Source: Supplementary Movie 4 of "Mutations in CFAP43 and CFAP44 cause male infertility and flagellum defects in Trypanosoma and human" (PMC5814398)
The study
The authors study two genes, CFAP43 and CFAP44, and their role in the flagellum, using sperm from infertile men, knockout mice made with CRISPR/Cas9, and the protozoan Trypanosoma brucei with RNA interference.

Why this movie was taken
To record the flagellar beat of mouse sperm. The supplement describes Movie 4 as trypanosomes, but the frames carry the Hamilton Thorne logo, the maker of the sperm analyser used for the mouse work, so the numbering and the images disagree. The sperm are most likely from Cfap44−/− males (described as Movie 1); the Cfap44+/− control (described as Movie 2) cannot be excluded, as no genotype is printed. Single greyscale panel, bright objects on a dark background; no fluorescent marker is mentioned. The blue rectangle and logo are overlays. For motility analysis the methods give a 100 µm deep chamber, 37 °C and 60 frames per second, but do not say that these settings apply to this file. 45 frames; no clock or scale bar.

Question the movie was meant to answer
How do the flagella and the sperm move, if at all?

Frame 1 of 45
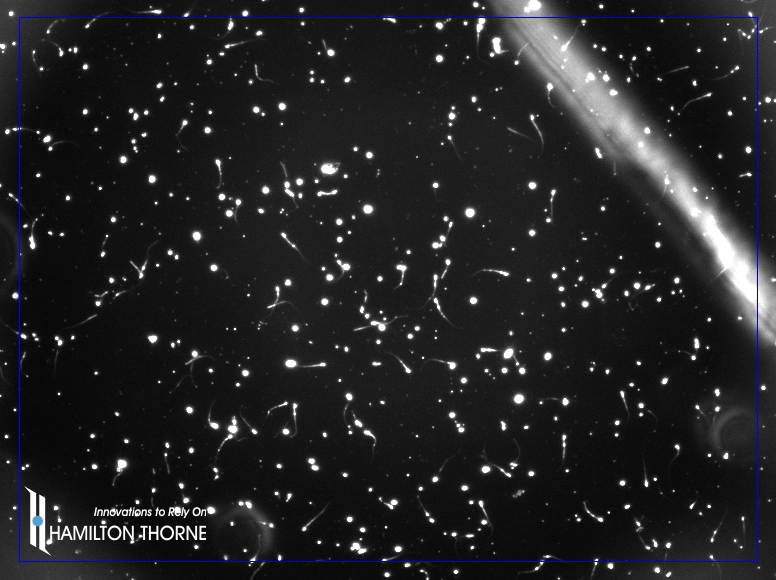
These are mouse sperm in suspension, most likely from Cfap44−/− males, although Cfap44+/− controls cannot be excluded. Each cell carries condensed DNA in its head and drives itself with one flagellum, whose mitochondria-wrapped midpiece leads into a thinner principal piece. Inside, dyneins use ATP to slide neighbouring microtubule doublets of the 9+2 axoneme. Switching that sliding between opposite sides turns it into bends that travel toward the tip and push the cell forward. Work in other ciliated organisms places CFAP43 and CFAP44 in a complex that tethers an inner-arm dynein to the doublet, so losing CFAP44 should disturb bend formation or coordination. The movie tests whether the flagella still beat and whether any beat produces swimming.

Now the sperm lie scattered in every direction, many with bright heads and straight or gently curved tails. Some flagella have bright knots near the head, possibly midpiece irregularities or retained cytoplasm. Apparent tail length is unreliable, because the thin distal flagellum scatters little light and may leave focus. The many round bodies without visible tails are probably detached heads, other cells or debris. Many tails are sharply resolved, but one frame cannot distinguish a stopped flagellum from one caught mid-beat, so motility remains open.

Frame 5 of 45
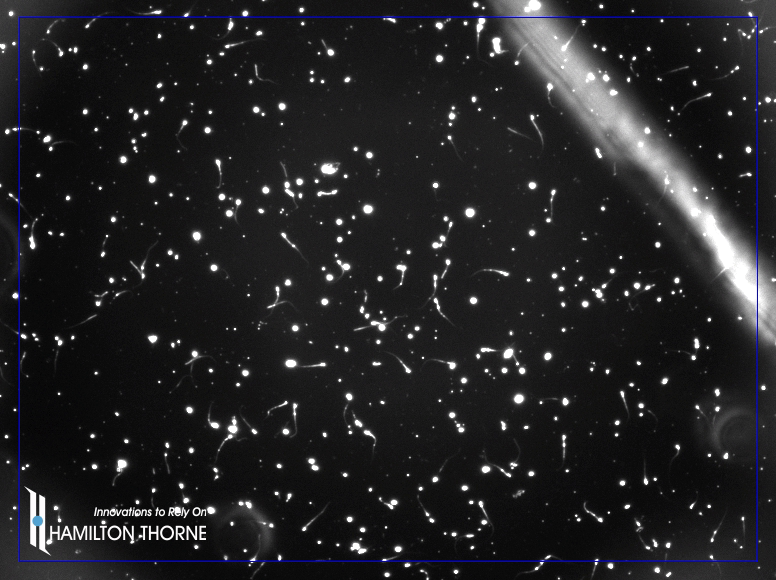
The sperm do not swim, and almost all flagella, straight and curved alike, keep their shapes. One exception near the centre lies end to end with a neighbour: its flagellum starts bent just behind the head, straightens by the next frame, and is bent again by the last, a swing of some 10 to 20 degrees that tips its head sideways. A straight-tailed sperm far from it also begins to draw its head back along its own axis.

If the file runs at 60 frames per second, only about 0.07 s has passed. Active mouse sperm beat roughly three to nine times a second depending on the medium (PMC4354980), so even this interval should show large shape changes in most tails. In the other recording from the same analyser filed with this paper, nearly every sperm is already beating and moving over so short a time.

A fixed curve means that sliding between doublets is not being converted into a propagating wave. Loss of CFAP44 would fit, and the contrast with the swimming sample makes the knockout reading more likely. Dead, ATP-depleted or stuck cells would look similar, but the cell that does bend probably has ATP and working dyneins.

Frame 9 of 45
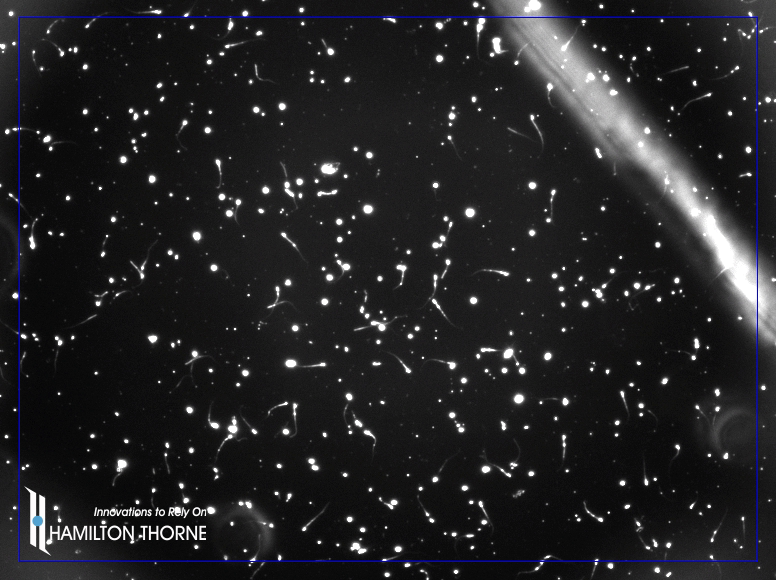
Most sperm remain motionless: no head advances, and the gently arched tails keep their curvature as steadily as the straight ones, so these curves look like fixed postures rather than phases of a wave. The central sperm is different. Its flagellum reaches its sharpest bend behind the head in the frame after the last note, then opens until it is almost straight, the part near the head straightening first and the next stretch about a frame later. The straight-tailed sperm draws its head back by about a third of a head length and then begins to return.

The central flagellum has now bent and opened twice, so its dyneins are probably cycling on ATP, with too small a stroke to move the cell. At 60 frames per second, if that rate applies, about 0.13 s has passed, roughly a full cycle at seven or eight beats a second, so an ordinary beat in the other cells is now harder to have missed.

The small bodies beside the tails are not visibly stirred. Stillness in cells of so many postures suggests a failure shared across the sample, probably of axonemal bending, but loss of viability or ATP could also stop most of them.

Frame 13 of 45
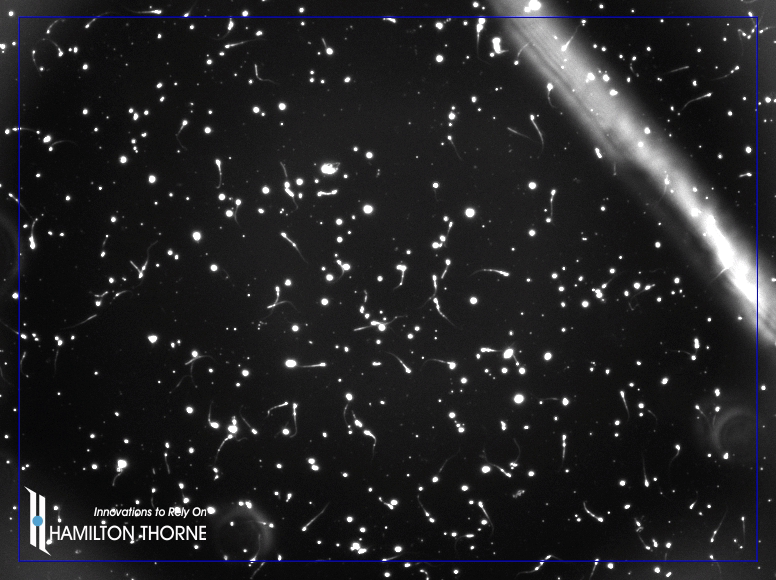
The sperm still make no progress, and nearly all their flagella hold the same straight or arched shapes. The central sperm, lying end to end with a neighbour, stays nearly straight for three frames and then bends sharply behind its head in the last one, to the same side as before, while its head end tips sideways. This is the third such bend, so it is a recurring movement rather than passive jitter. An isolated arched sperm elsewhere also flexes slightly where the tail joins the head, straighter at first and then more curved.

These cells probably still have ATP and some working dyneins, but the sliding they produce is too weak or poorly coordinated to propel them. That favours an axonemal fault over cell death in the moving sperm and says less about the still ones. In Tetrahymena lacking Fap44, the stroke is reduced and some cilia are immotile or merely rotate (PMC6208767), a mixture that resembles this one.

At 60 frames per second, about 0.2 s has now passed since the first frame, so a normal beat across the population is increasingly unlikely.

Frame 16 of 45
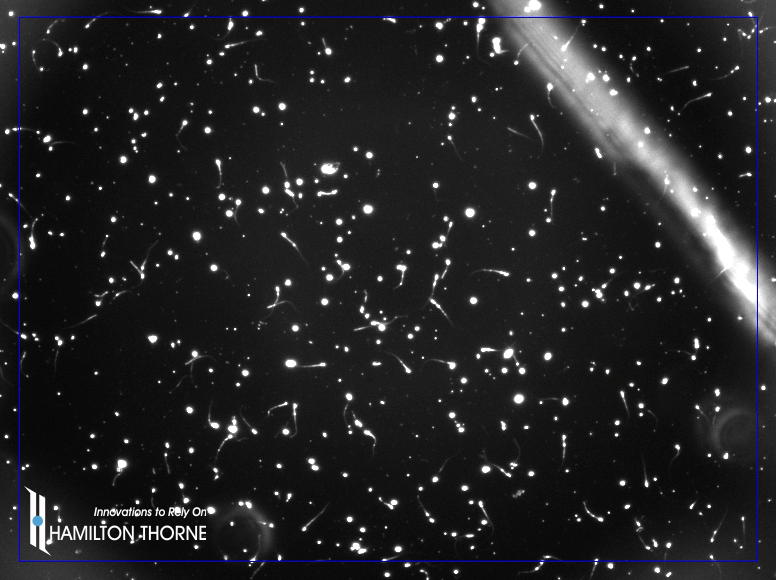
The central sperm swings again: the bend near its head is sharpest for two frames, then opens out until the proximal flagellum is straight and starts to tilt the other way, while the head end moves sideways. The region near the head reverses first and the next part of the tail follows a frame or so later, so the change spreads outward along the flagellum rather than appearing everywhere at once.

The neighbour whose tail meets this head tilts as well, by roughly 10 to 15 degrees over the same frames. The two cells therefore move as a linked pair, and either could be tugging the other. Cells and particles around them stay put, so fluid drift is unlikely.

Dyneins in at least one of these flagella are probably sliding doublets with ATP and letting the bend relax from the base outward. The excursion is small, the tip is too faint to follow, and neither cell gains ground. Most other sperm keep fixed shapes, so the failure to swim remains nearly universal, though this alone does not establish loss of CFAP44.

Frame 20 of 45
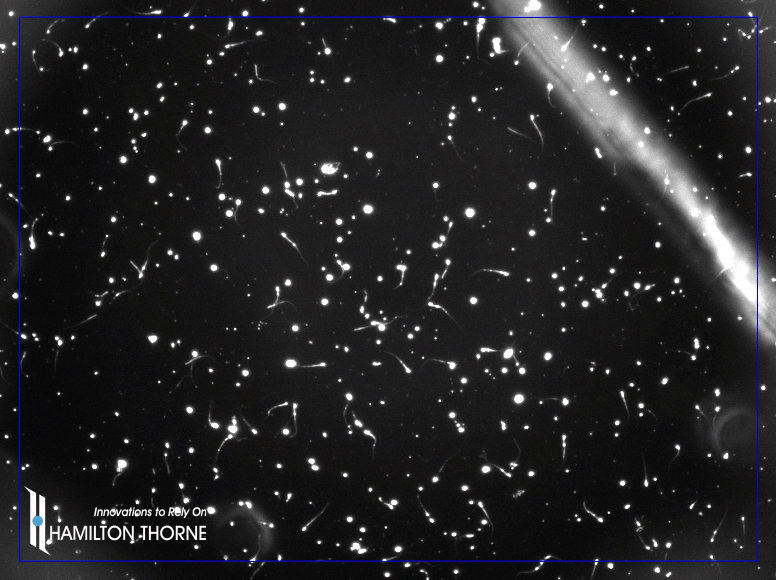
The central sperm now bends to the opposite side. After the proximal flagellum straightened, it goes on tilting step by step until it forms an arch facing the other way from every earlier bend, and the outer tail swings sideways with it. From the last bend to this one the region near the head has turned through about 45 degrees, the largest movement so far, yet the cell gains no ground.

A bend that reverses sides is what alternating dynein activity on opposite sides of the axoneme should produce, so this is probably a true beat stroke powered by ATP rather than a bend that merely relaxes and returns. The neighbour stays tilted while the head beside it is displaced, so the two cells remain mechanically linked and some of the motion may be passed between them.

The contact, or adhesion to the glass, may also hold the pair in place. Another sperm, with a round, enlarged head and a short tail, is slowly swinging that head sideways while the tail turns about its far end, without visible bending. Most of the rest stay rigid, straight or curved.

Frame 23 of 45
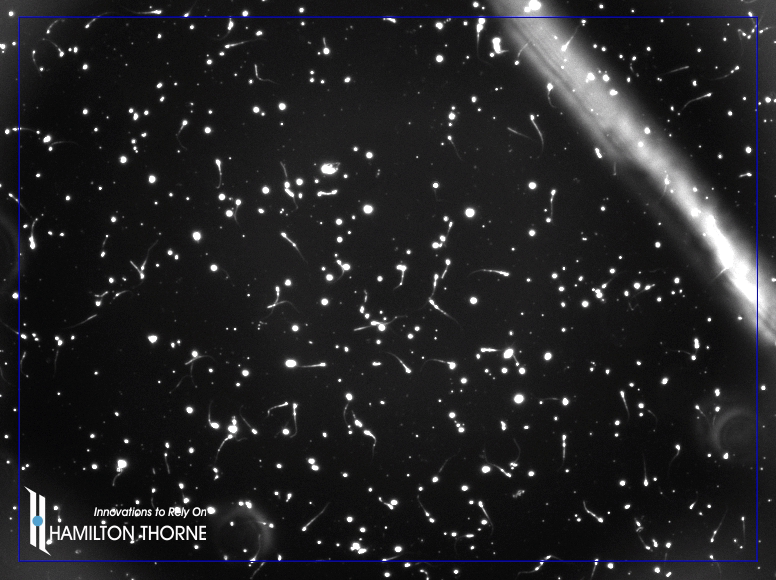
The central sperm passes its reversed bend outward. The arch holds for one more frame, then the flagellum straightens just behind the head while the outer part stays bent, so by the last frame the bend lies farther along the tail than where it began. The head end swings back, and the neighbour rocks with it, which again shows that the pair move together; the surrounding particles stay still.

This delay of two to three frames between the base and the outer tail looks like a short travelling bend, although an active wave cannot be separated from a tail that passively follows its base, and the tip is too faint to see. Opposite bends have come about seven frames apart, so that interval is half a cycle rather than a whole one: a full cycle would take about 14 frames, four to five a second if the file runs at 60 frames per second. In the paper's recording of swimming sperm, many heads swing through a cycle in only three to five frames.

This flagellum therefore probably has ATP and dyneins that can alternate, but beats slowly and without useful thrust. The straight-tailed sperm draws its head back a second time. Most others keep their shapes.

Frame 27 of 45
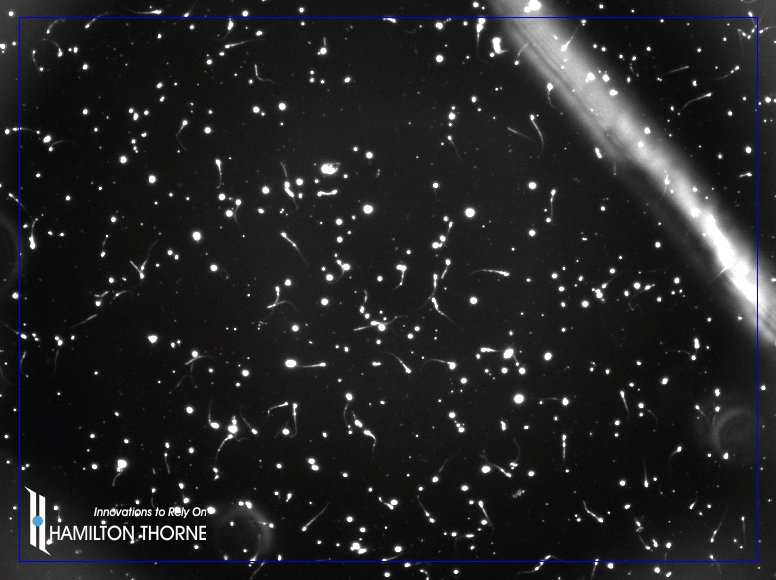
The central sperm completes its full cycle. Its flagellum passes through a nearly straight posture, then over the last two frames bends near the head to the original side, opposite to the arch before it. The same-sided bend was last seen about 13 frames earlier, so dyneins on opposite sides of this axoneme are probably taking turns, with the curve strongest near the head and no ground gained. The linked neighbour tilts once more and then returns.

A second sperm, beside the straight-tailed cell and well away from this pair, now turns abruptly: after holding still so far, its head rotates by tens of degrees and its proximal tail curves round, mostly within the last two frames. The head moves by several times the jitter of nearby bodies, so this is a real bend. It is probably a single active stroke, although release of an attached head could also let a strained tail spring round.

The sperm with the round head stops its slow sideways swing as it meets a small stationary body. Motor activity therefore probably survives in more than one cell, but most flagella hold their shapes and none swims, whether from faulty axonemes, poor viability or attachment.

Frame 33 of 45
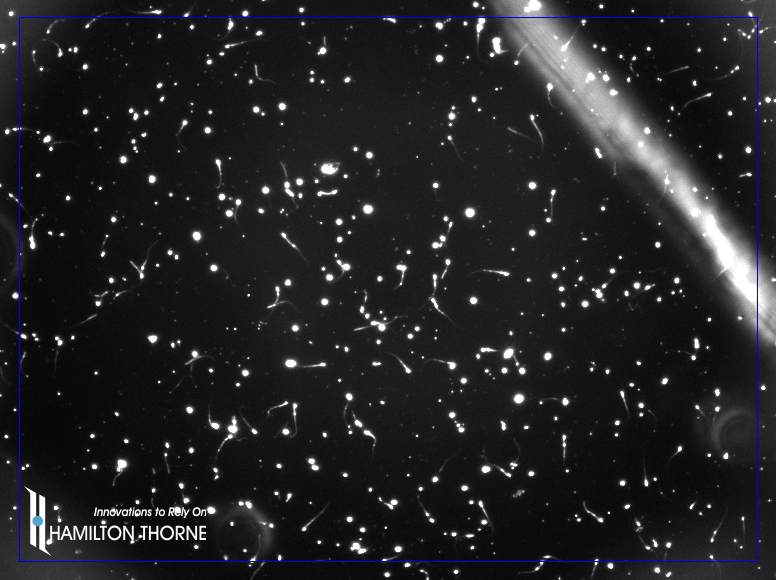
The sperm still do not swim, and bending remains confined to very few cells. The central flagellum relaxes within two frames, stays nearly straight, then bends again at the end to the same side as before, without the opposite arch in between. This cycle takes about six frames, so the cell mixes small one-sided strokes with the larger two-sided stroke seen earlier. Its dyneins are probably still active but switch sides irregularly.

The second sperm completes its turn at the start of the interval and then keeps the new posture, head reoriented and tail curved, instead of swinging back. It therefore looks like one abrupt reorientation, not a rhythmic beat. The straight-tailed cell beside it draws its head back slightly again.

At 60 frames per second, about half a second has now passed. In the paper's recording of swimming sperm, cells cover roughly two head-plus-midpiece lengths in the same number of frames as this whole movie; here no beating cell has advanced by even half of one. This strengthens the case for a population-wide failure of propulsion, but faulty axonemes, poor viability and adhesion to the glass remain hard to separate.

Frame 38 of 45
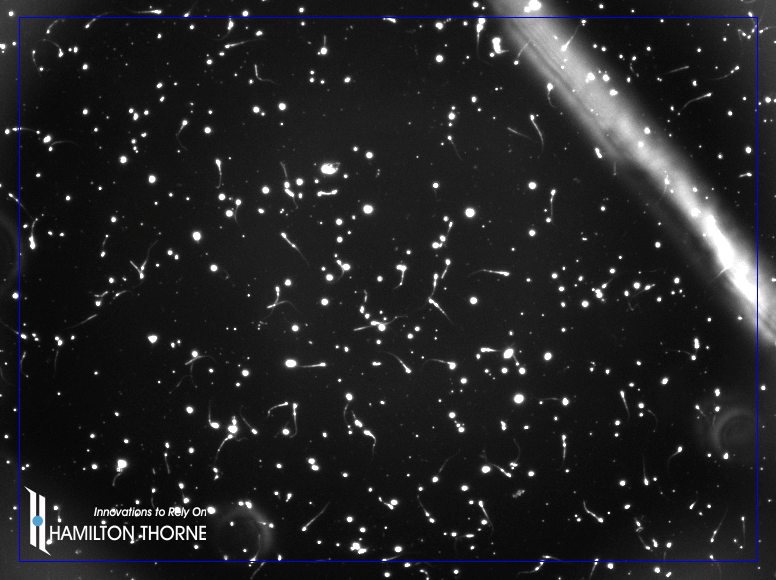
The central sperm opens its proximal bend again: the flagellum straightens within two frames and then leans slightly to the opposite side, a weak version of the reversed arch it made earlier. The linked neighbour tilts by about 15 degrees over the same frames and swings partly back by the end, so the two cells still move as one unit. Dyneins here are probably still being switched on and off, which needs ATP, but the stroke has become smaller and the cell gains no ground.

The second sperm keeps the new posture it took after its abrupt turn. A held bend suggests that sliding on one side was not answered from the other, or that the cell stuck again in its new position. The isolated arched sperm straightens a little near its head and then curves back, another small movement without progress.

The other flagella keep their straight or arched shapes. A few flexing cells among so many still ones suggest that the medium permits some motor activity, but they cannot separate axonemal failure from poor viability or adhesion in the rest.

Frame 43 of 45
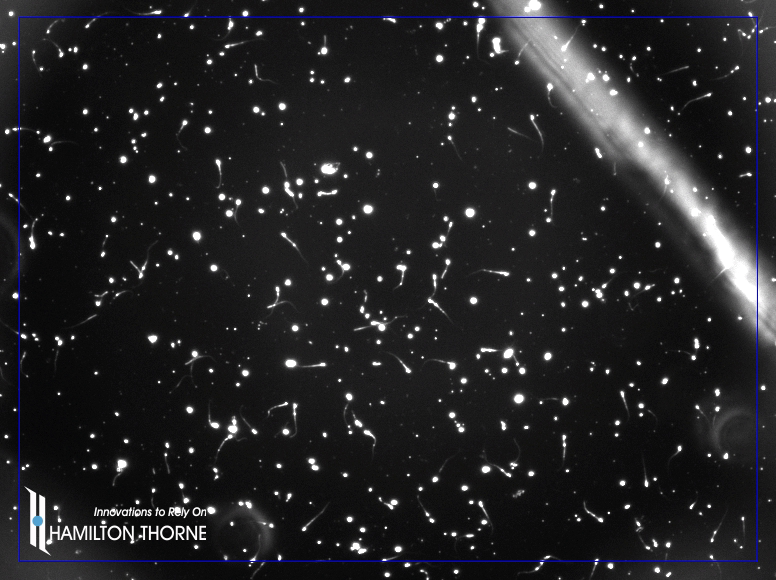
The central sperm bends near the head once more, to its usual side, over the first two frames, then opens and leans slightly the other way by the end. The bend comes six to seven frames after the previous one, so the one-sided rhythm continues, at a smaller amplitude than the large strokes earlier. The neighbour rocks with it, and neither gains ground. Dyneins in this axoneme are therefore probably still cycling, with the tip too faint to show whether any of the bend reaches it.

The second sperm stays in its new posture, the sperm with the round head remains against the small body it met, and no other flagellum shows a large bend. If the file runs at 60 frames per second, about 0.7 s has passed without one sperm swimming.

That argues against a normally motile population and suits sperm lacking CFAP44, since the paper's other recording from the same analyser shows nearly all its sperm swimming, as the heterozygous control should. Viability staining would identify dead cells. Stripping the membrane and supplying ATP would then help separate ATP shortage, where beating should return, from a faulty axoneme, where it should not recover normally.

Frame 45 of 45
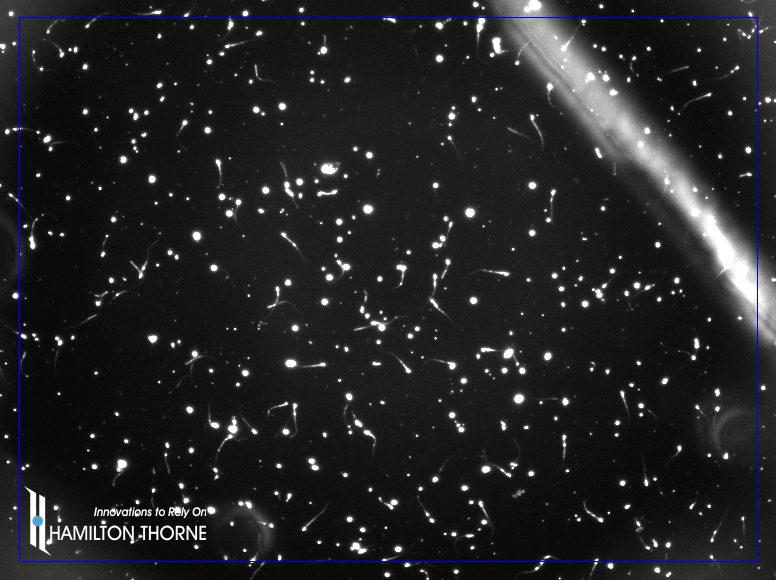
The sperm end the movie as they began it, with no cell swimming. Over these last two frames nearly all flagella hold their shapes, while the central sperm swings slightly back toward its usual bend, a small change that continues its rhythm.

Across the movie, most flagella fail to beat. One bends repeatedly near its head, once reversing fully to the opposite side with the change spreading outward along the visible tail, while the neighbour it touches rocks with it. A second sperm turned abruptly and stayed turned, and a few others flex slightly or draw their heads back. In the central cell, dyneins are probably still using ATP to slide doublets, but the strokes are small, slow and irregular and give no thrust.

That fits loss of the CFAP44-containing tether, which should disturb dynein control and bend formation. In mice, loss of Cfap44 is reported to leave sperm immotile with axonemal defects (PMC6398242). The still cells could have the same fault in stronger form, but death, ATP shortage or adhesion remain possible. So few moving cells and less than a second, if the rate is 60 frames per second, cannot settle the mechanism.

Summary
A sperm flagellum swims when dyneins, powered by ATP, slide microtubule doublets alternately on opposite sides of the axoneme and the resulting bends travel to the tip. Work in other ciliated organisms places CFAP43 and CFAP44 in a complex tethering an inner-arm dynein (PMC6208767, PMC6398242), so its loss should disturb this control. Here, no sperm swims in 45 frames, about 0.7 s if recorded at 60 frames per second, and most flagella hold straight or arched postures. One central sperm beats weakly in place: it bends near the head around frames 6, 14, 27, 33 and 39 to 40 (0.08, 0.22, 0.43, 0.53 and 0.64 s), and at 20 to 21 (0.32 to 0.33 s) arches fully to the opposite side. That reversed bend shifts outward along the visible tail by 23 (0.37 s). The neighbour touching its head rocks with it. A second sperm, beside a straight-tailed cell, turns abruptly between frames 24 and 28 and keeps its new posture. A sperm with a round, enlarged head slowly swings that head sideways from frame 1 until it meets a small stationary body at frame 27.

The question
The movie answers it in part. Most flagella look immotile and no sperm progresses, as frames 1 and 45 show directly; a few cells move without swimming. The clearest motion is the central cell's, with opposite bends at frames 14, 20 and 27. The genotype is not printed, but the files support Cfap44−/−. Those filed as Movies 1 to 3 show trypanosomes, and the one filed as Movie 5 comes from the same analyser with the same fixed bright streak; its sperm nearly all beat and swim about two head-plus-midpiece lengths in 45 frames. These two mouse files, in order, match the described knockout and heterozygous control. What is not answered is why the tails fail: axonemal faults, death, low ATP or adhesion could each stop them. Very slow beats could be missed, and fine distal waves may not be resolved.

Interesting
First, the central sperm mixes small one-sided strokes, returning every five to eight frames, with one large two-sided cycle of about 13 frames. Many swimming sperm in the companion recording cycle in three to five. Motors may still switch sides but do so slowly and irregularly when the tether is missing. Confidence is high for the reversal and low for the mechanism, because the cell is linked to its neighbour. Longer, faster recordings of unattached cells, with tail curvature traced in both genotypes, would test this.

Second, the sperm beside the straight-tailed cell rests for over 20 frames, turns within about four, then holds. It could be one uncompleted stroke or the release of a strained, stuck tail; the slow swing of the round-headed cell could likewise be drift of a tethered cell. I am confident of both movements, not of their causes. Tracking beads nearby and blocking dynein would separate these.

Third, small round bodies without visible tails are far more abundant here than in the swimming sample, so breakage, other cells or poor sperm output may contribute. The bright knots behind the heads are less telling: the swimming sperm carry them too, and cytoplasmic droplets are common on mouse epididymal sperm (PMC3796460). Short tails cannot be judged from such faint ends, and gross flagellar malformation was reported in mice for loss of Cfap43 but not Cfap44 (PMC6398242). Confidence is low. Tubulin and DNA staining, plus electron microscopy against controls, would test it.

